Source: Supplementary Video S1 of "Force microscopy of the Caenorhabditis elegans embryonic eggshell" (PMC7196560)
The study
The authors press a fine tungsten needle (tip radius at most 1 µm) attached to a force sensor down onto living wild-type (N2) C. elegans embryos, record force against indentation depth, and test how chemical treatments of the eggshell affect its mechanics.

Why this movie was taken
It illustrates egg shape during indentation in four conditions. Bright-field, no fluorescent marker; eggs lie in buffer on a glass slide, viewed with an inverted microscope (20x objective), with the needle coming from above. Four labelled panels: untreated (top left), bleached 2 min (top right), bleached 5 min (bottom left), 2 min bleach then chitinase for about 15 min (bottom right). White rectangles frame the eggs and red ones are added later; the paper does not explain them, but they presumably mark egg length and width before and during pressing. In the paper's shape measurements the force was 5.0 µN, or 0.5 µN for chitinase-treated eggs; the forces, embryo stages and frame timing in this movie are not stated. Scale bar 10 µm.

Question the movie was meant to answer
Does the egg's outline (length and width) change when it is pressed from above, and does this differ between shell treatments?

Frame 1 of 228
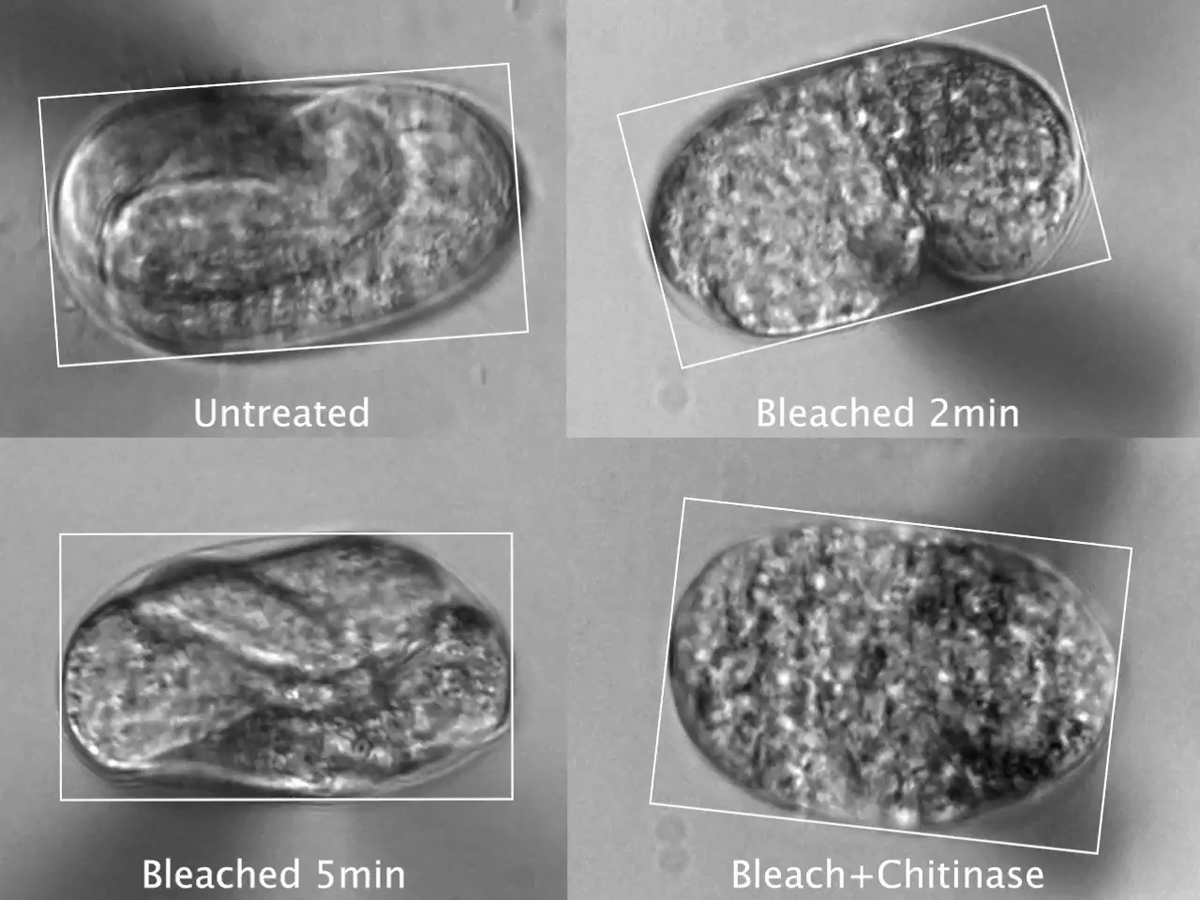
Each egg is a C. elegans embryo inside a layered shell: an outer vitelline layer, a chitin layer, and an inner proteoglycan layer. Beneath these lie a lipid-rich permeability barrier and the fluid around the embryo. From other work, the shell holds the egg's oval shape and protects the embryo, and chitin is thought to carry much of its stiffness. Bleach attacks the outer layer and chitinase digests the chitin, so pressing from above tests which layer stops the egg from flattening and spreading sideways.

All four eggs appear to be at rest, with only the white reference boxes drawn; the blurred shadows are probably the needle out of focus above. The untreated embryo has elongated and folded back on itself. The 2 min-bleached embryo is at about the bean-to-comma stage, with a deep cleft where the body bends. The 5 min-bleached embryo is also folded, with clear fluid gaps between its body and a still-smooth shell. The chitinase-treated embryo is a granular mass with no visible fold, probably younger, and nearly fills its shell. This egg is also rounder, about 1.5 times as long as wide against about 1.7 in the others, perhaps because the weakened shell yields to internal pressure, though natural variation or stage could explain it.

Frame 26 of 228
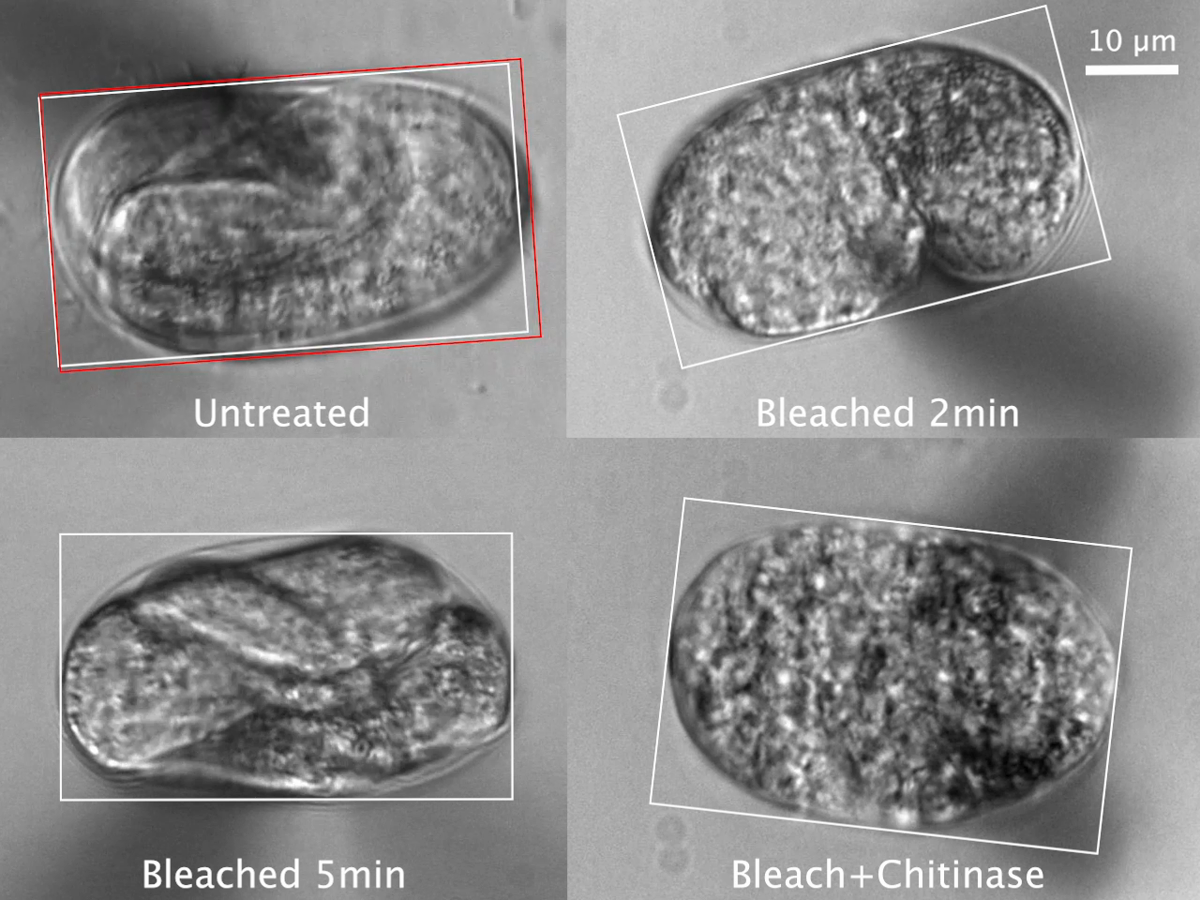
The untreated egg appears to be taking load from the needle and barely spreading sideways. Late in the interval its shell edge moves out by only about 0.3–0.7 µm, mostly at the end away from the fold's inner bend and on the neighbouring flank, so length and width each grow by about 1%. The box then drawn, presumably marking the pressed shape, is about 2% longer and 3–4% wider, but it overstates the change because the resting box cut inside the shell at that end. The embryo and its surrounding fluid are nearly incompressible, so volume displaced by a dent above must go elsewhere; a stiff intact shell would probably confine the dent near the tip and allow only a slight bulge.

Inside, the folded embryo changes more than its shell. In the same few steps the inner bend loses its crisp boundary, and the dark zone reaching in from the nearby flank extends slightly toward it. That zone is continuous with the needle's blurred shadow outside the shell, so it is probably the needle coming closer to focus and not dark tissue. The needle probably pushes the soft body aside or out of the focal plane, though an embryo at this stage could also twitch by itself.

The three treated eggs are shown as still images here, so they offer no comparison yet.

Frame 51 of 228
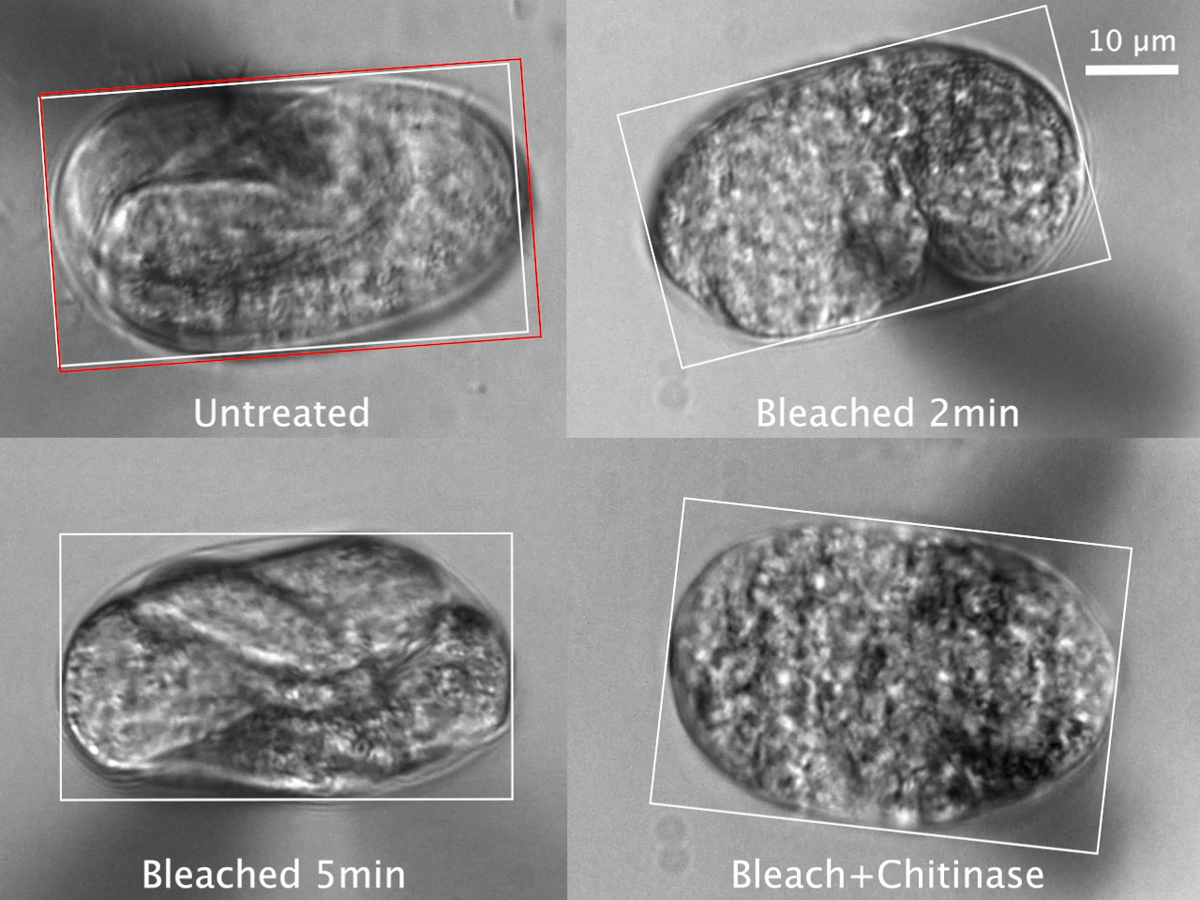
The 2 min-bleached egg now appears to take load, and its contents and shell change together in small, even steps near the end of the interval. Granules in the larger body half blur and shift, and the bright edge along the cleft side of that half fades. The dark zone beside the cleft also broadens, but it joins the needle's shadow outside the shell, so it is probably the needle nearing the focal plane more than a change in the tissue.

The shell around the larger body half edges outward on both sides, by about 0.6 µm beside the cleft and a similar amount at the opposite shoulder, making the egg a little over 1% wider with less change in length. The needle is probably displacing tissue and fluid below the tip, while the chitin layer limits sideways spread; in other work bleach removes the outer vitelline layer and leaves the rest of the shell intact (PMC5603424). The panel was a still image before this, so the sudden onset only marks where its clip begins.

The untreated, 5 min-bleached and chitinase-treated eggs are also still images here, so they say nothing yet about holding, creep or the effect of losing chitin.

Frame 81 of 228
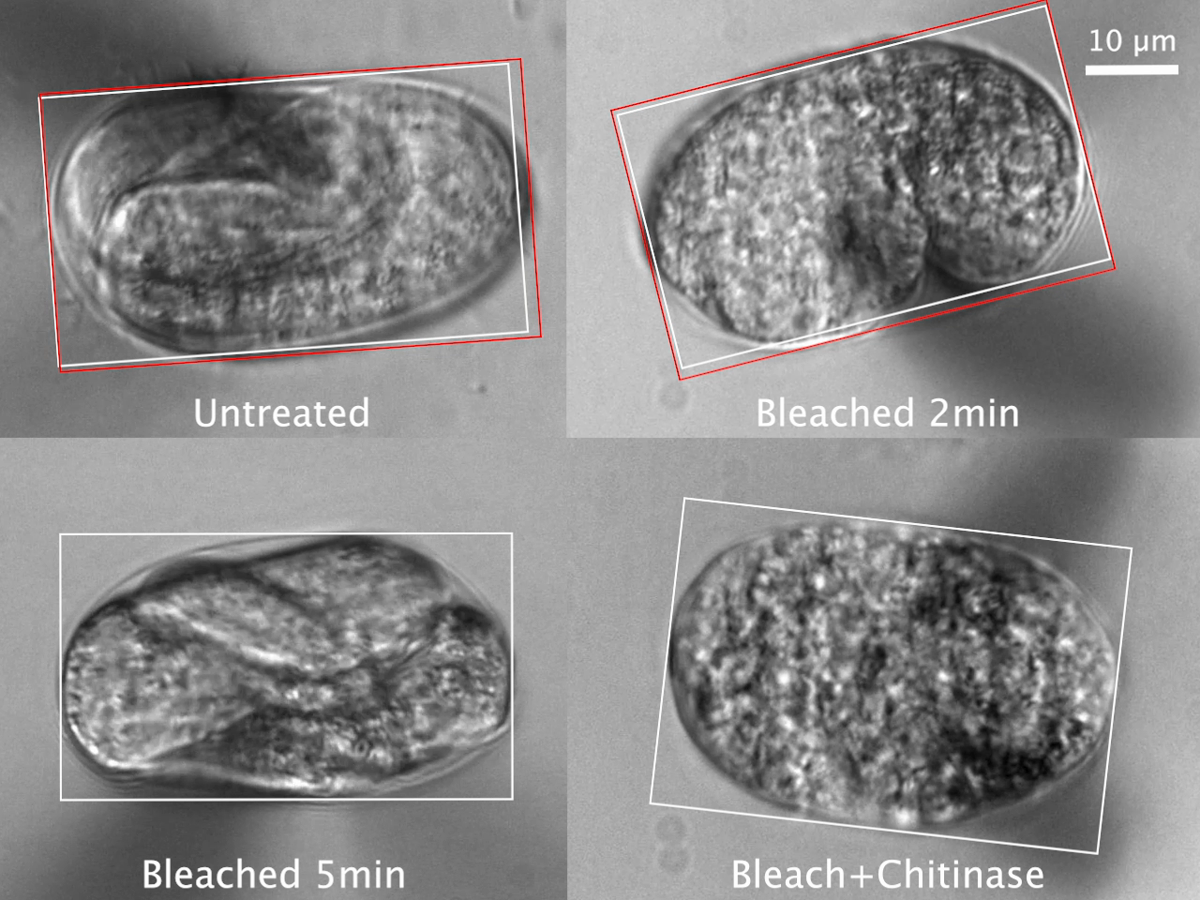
The 2 min-bleached egg finishes yielding to the apparent load, and spreads more across its short axis than along its length. Early in the interval the shell keeps bowing outward on both sides of the larger body half, by about 1 µm in all beside the cleft and about as much at the opposite shoulder, and then the press ends. The box added with the last step is about 6% wider but only 1–2% longer than at rest. Displaced fluid and tissue probably press the shell outward where its long flanks are less curved and easier to bow than the tight ends.

Inside, the needle's shadow beside the cleft deepens and granules in both halves move in and out of focus, yet the cleft persists, so the embryo deforms without visibly bursting.

One egg per treatment, at different stages and unstated forces, cannot show that bleach softened the shell. The other three panels are paused, so the untreated egg's stillness is not evidence of a stable shell.

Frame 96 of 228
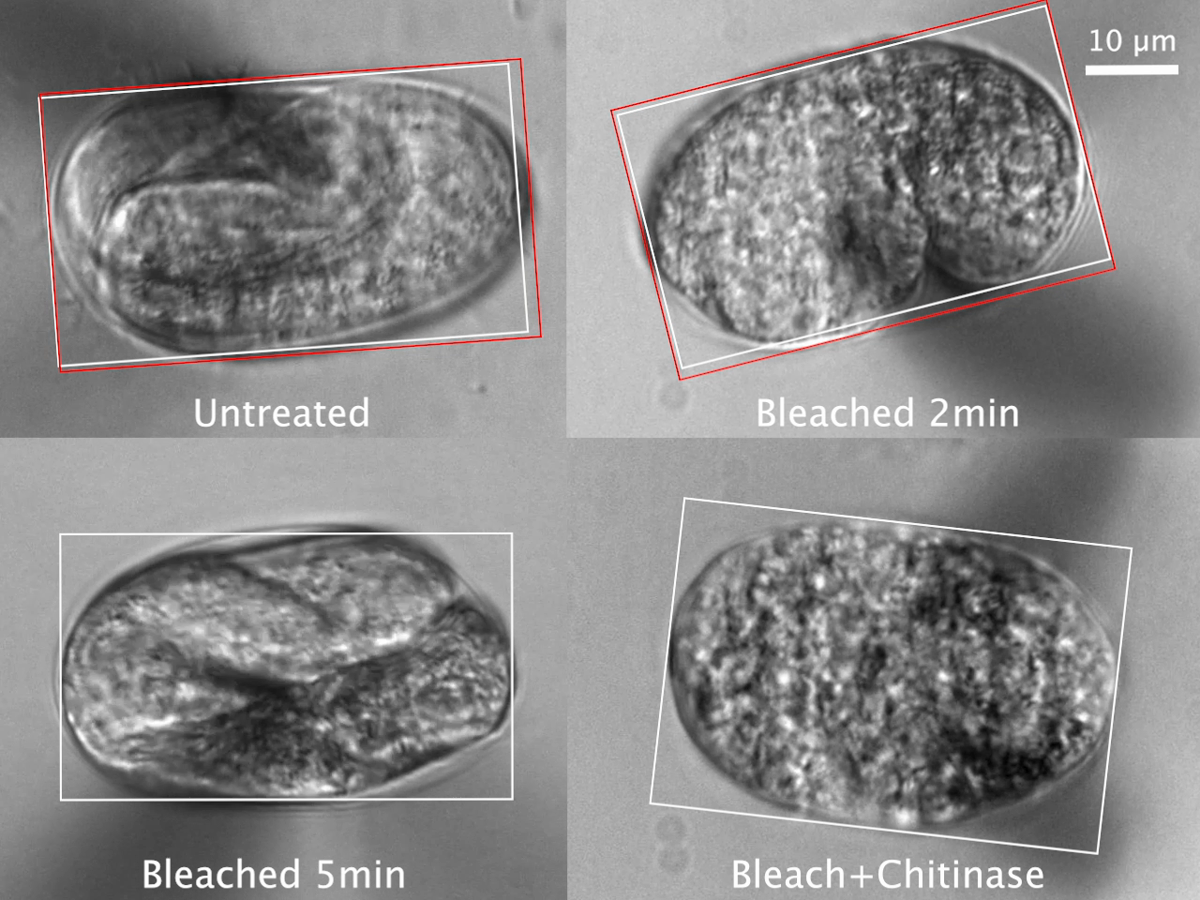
The 5 min-bleached embryo rearranges first and its shell yields progressively after it, so two processes may overlap here. As the panel starts to move, the body folds shift against each other while the outline barely changes: granular tissue at their meeting point gives way to a dark wedge, and the rounded edge of one upper fold comes into and out of sharpness. The first step is one of the largest, so it may include a cut between the resting image and the clip. Twitching is plausible, since in other work muscle becomes active after roughly 1.7-fold elongation (PMC11189629), earlier than this folded stage. However, the folds never return to an earlier arrangement, so steady pushing by the needle explains them as well.

The upper long flank then bows out gradually, from about 0.15 µm a third of the way through the movement to a little over 1 µm by the end, and the lower flank by about half as much. The egg is by then about 6% wider with almost no change in length. The body moves with the upper flank, narrowing the fluid gap there. The central wedge darkens in line with the needle's shadow outside the shell, so it is probably the needle nearing focus, perhaps lying between the parted folds. This coupled change fits pressing that drives tissue and fluid sideways, again mainly across the short axis. The shell shows no visible rupture, and the other panels are paused.

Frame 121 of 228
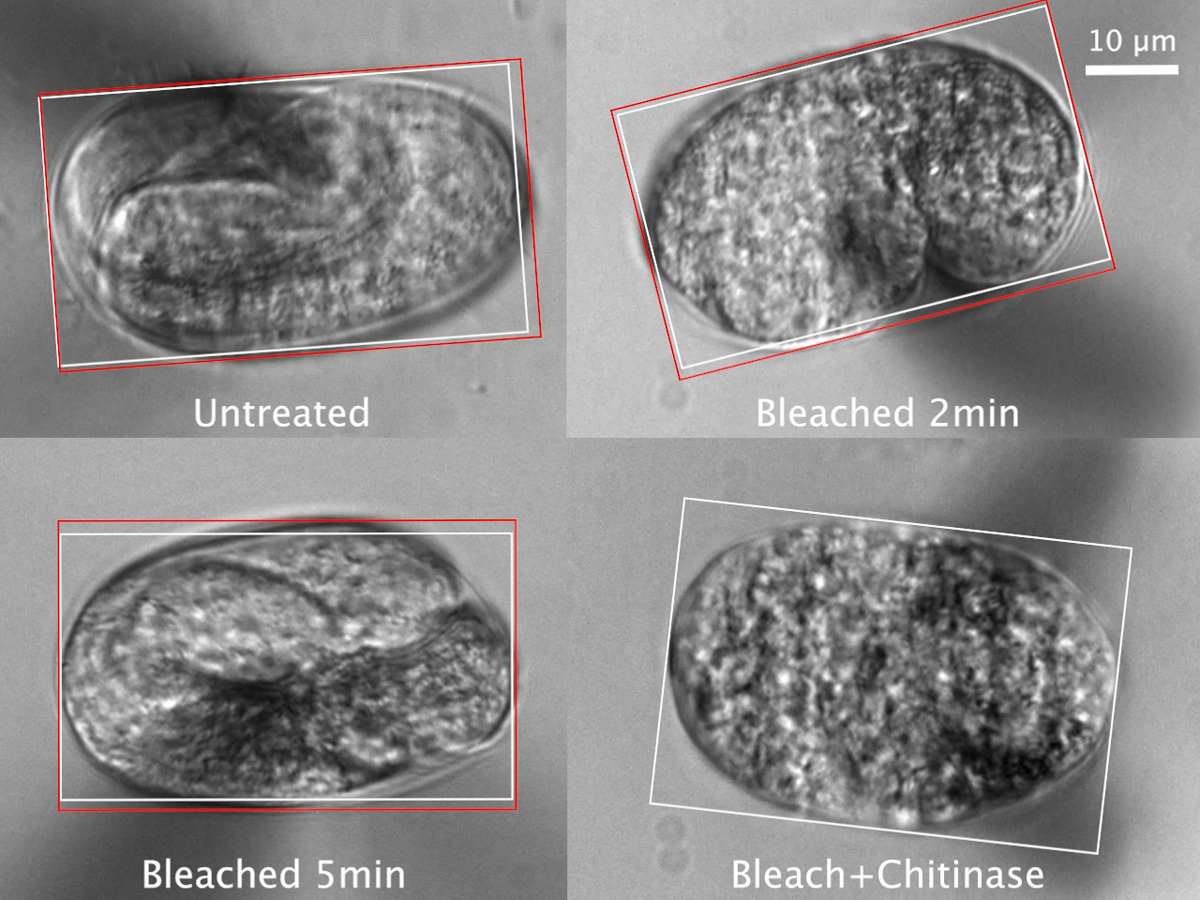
The 5 min-bleached egg finishes yielding in the first few steps of the interval, continuing the same gradual spread across its short axis. The upper flank bows out by nearly another micrometre and the lower one less, giving totals of about 2 and 1 µm from rest. The box then drawn is about 9% wider but only 1–2% longer than at rest. That matches the 2 min-bleached egg's pattern, where displaced contents apparently push out the flatter flanks while the tightly curved ends hold.

Inside, the embryo shifts with the shell. Granular tissue comes to fill more of the space along the lower flank, and the narrow dark wedge between the folds broadens into a dark fan that points back to the needle's shadow outside. The fan is probably the needle's shadow sharpening as the tip sinks, with fluid and soft body being redistributed beneath it; a twitch could contribute. The folds stay distinct, and no rupture or leakage is visible.

The widening exceeds the 2 min egg's roughly 6%, which would fit a shell weakened by longer bleaching, but embryo stage, needle position or force could also explain it. The panel then pauses, so recovery is untested; the chitinase-treated egg is still a resting image.

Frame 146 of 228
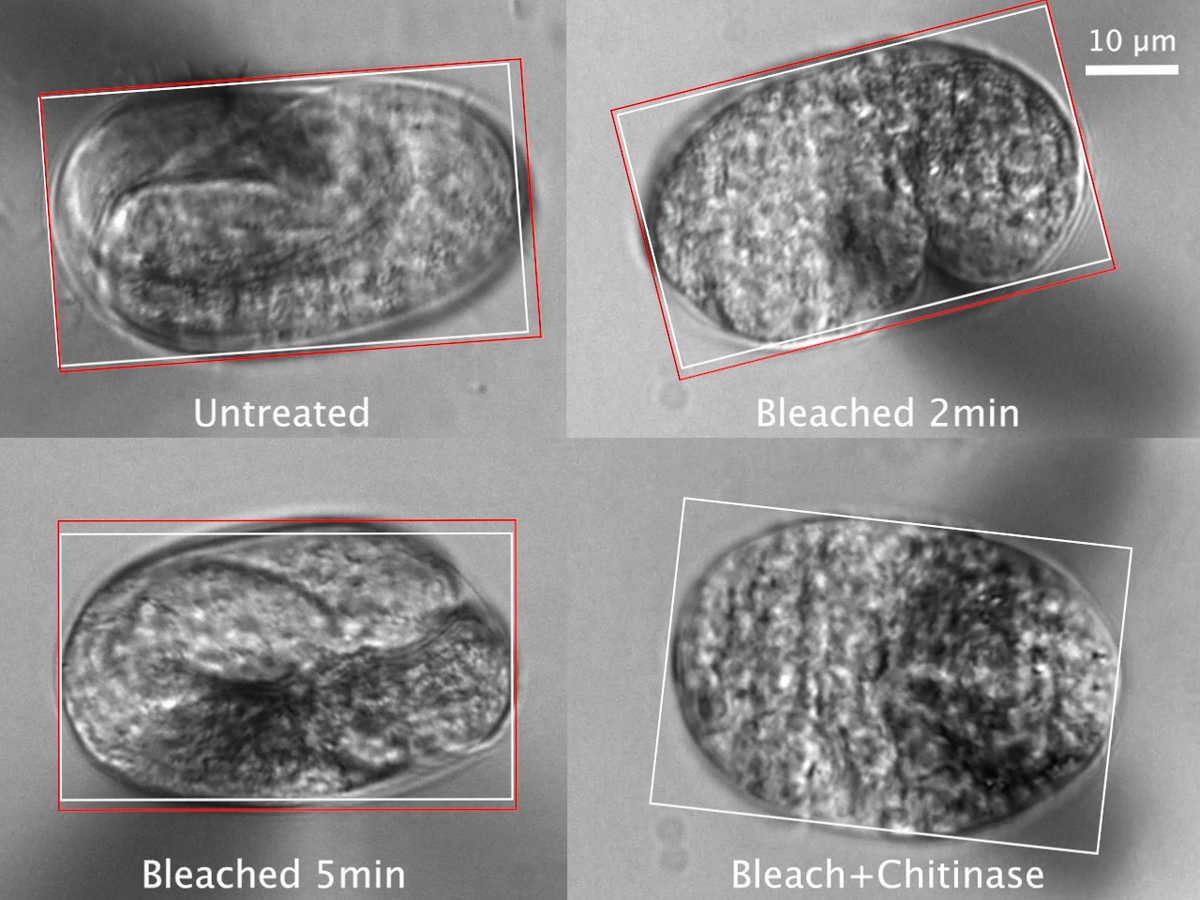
The chitinase-treated egg now appears to take load, and it widens steadily from almost the first step, with its contents moving along with the shell. Both long flanks creep outward by about 1 µm, past the resting box, so the egg is about 6% wider by the end of the interval. Its length hardly changes; the whole egg slips about half a micrometre toward the needle's side, so the ends shift together. With its chitin digested, the shell probably offers little resistance, letting the dent deepen gradually. The number of frames cannot show that it yields more slowly or smoothly than the bleached eggs, because playback speed and loading rate are unknown and those eggs also spread in even steps.

In the half nearer the needle, separate dark patches merge into a broad dark zone with faint arcs inside it. The zone joins the needle's blurred shadow outside the egg, so both are probably the out-of-focus needle drawing nearer, although cells displaced by the dent could add to the pattern; the point of contact cannot be placed yet.

The embryo still fills its shell, with no visible rupture or leakage. The other panels remain paused, and no pressed-shape box is drawn here yet, so treatments cannot yet be ranked.

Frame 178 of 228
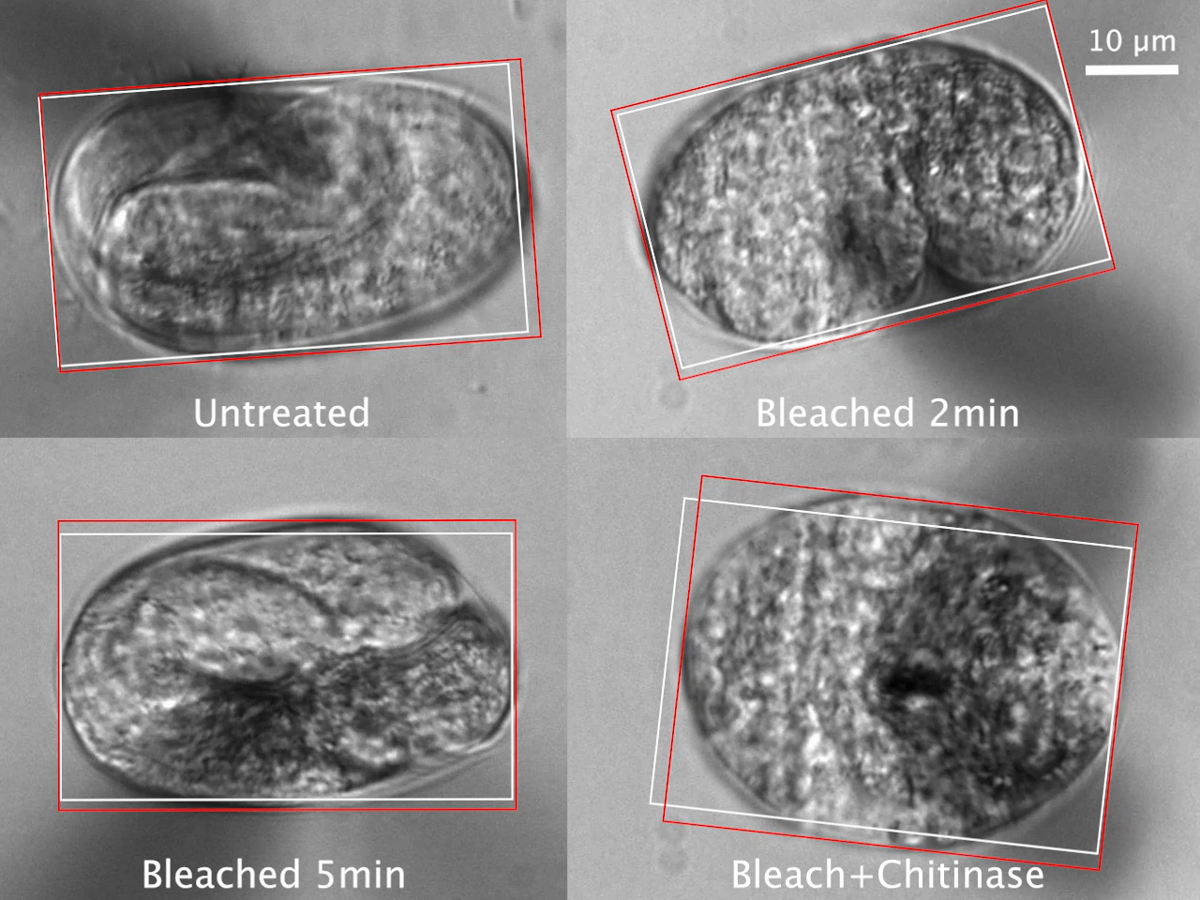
The chitinase-treated egg gives way much further, and its outline becomes rounder instead of only bowing at the flanks. Both long flanks keep spreading, and partway through the end away from the needle's side begins to pull inward, by about 1 µm; then the motion stops. The new box is about 13% wider (roughly 4 µm) but 2–3% shorter than at rest. Widening while shortening suggests that the chitin-depleted shell bends easily toward a circular outline, where the bleached eggs' ends held. In other work, embryos whose chitin layer is removed round up into a sphere (PMC5603424); this egg stays oval, so some shell support probably remains.

As the shortening begins, a compact dark spot forms near the egg's middle, at the front of the needle's shadow, and sharpens. This is probably the needle tip or the dent under it nearing the focal plane, as the labelled indenter looks in this study's other movie, so the load is likely centred there. Granular contents redistribute around it, with no visible leakage.

This is the largest widening of the four, and it fits a main stiffening role for chitin. The sharp tip also hints at a deep dent, though, so needle depth, unstated force and the embryo's stage could account for part of it.

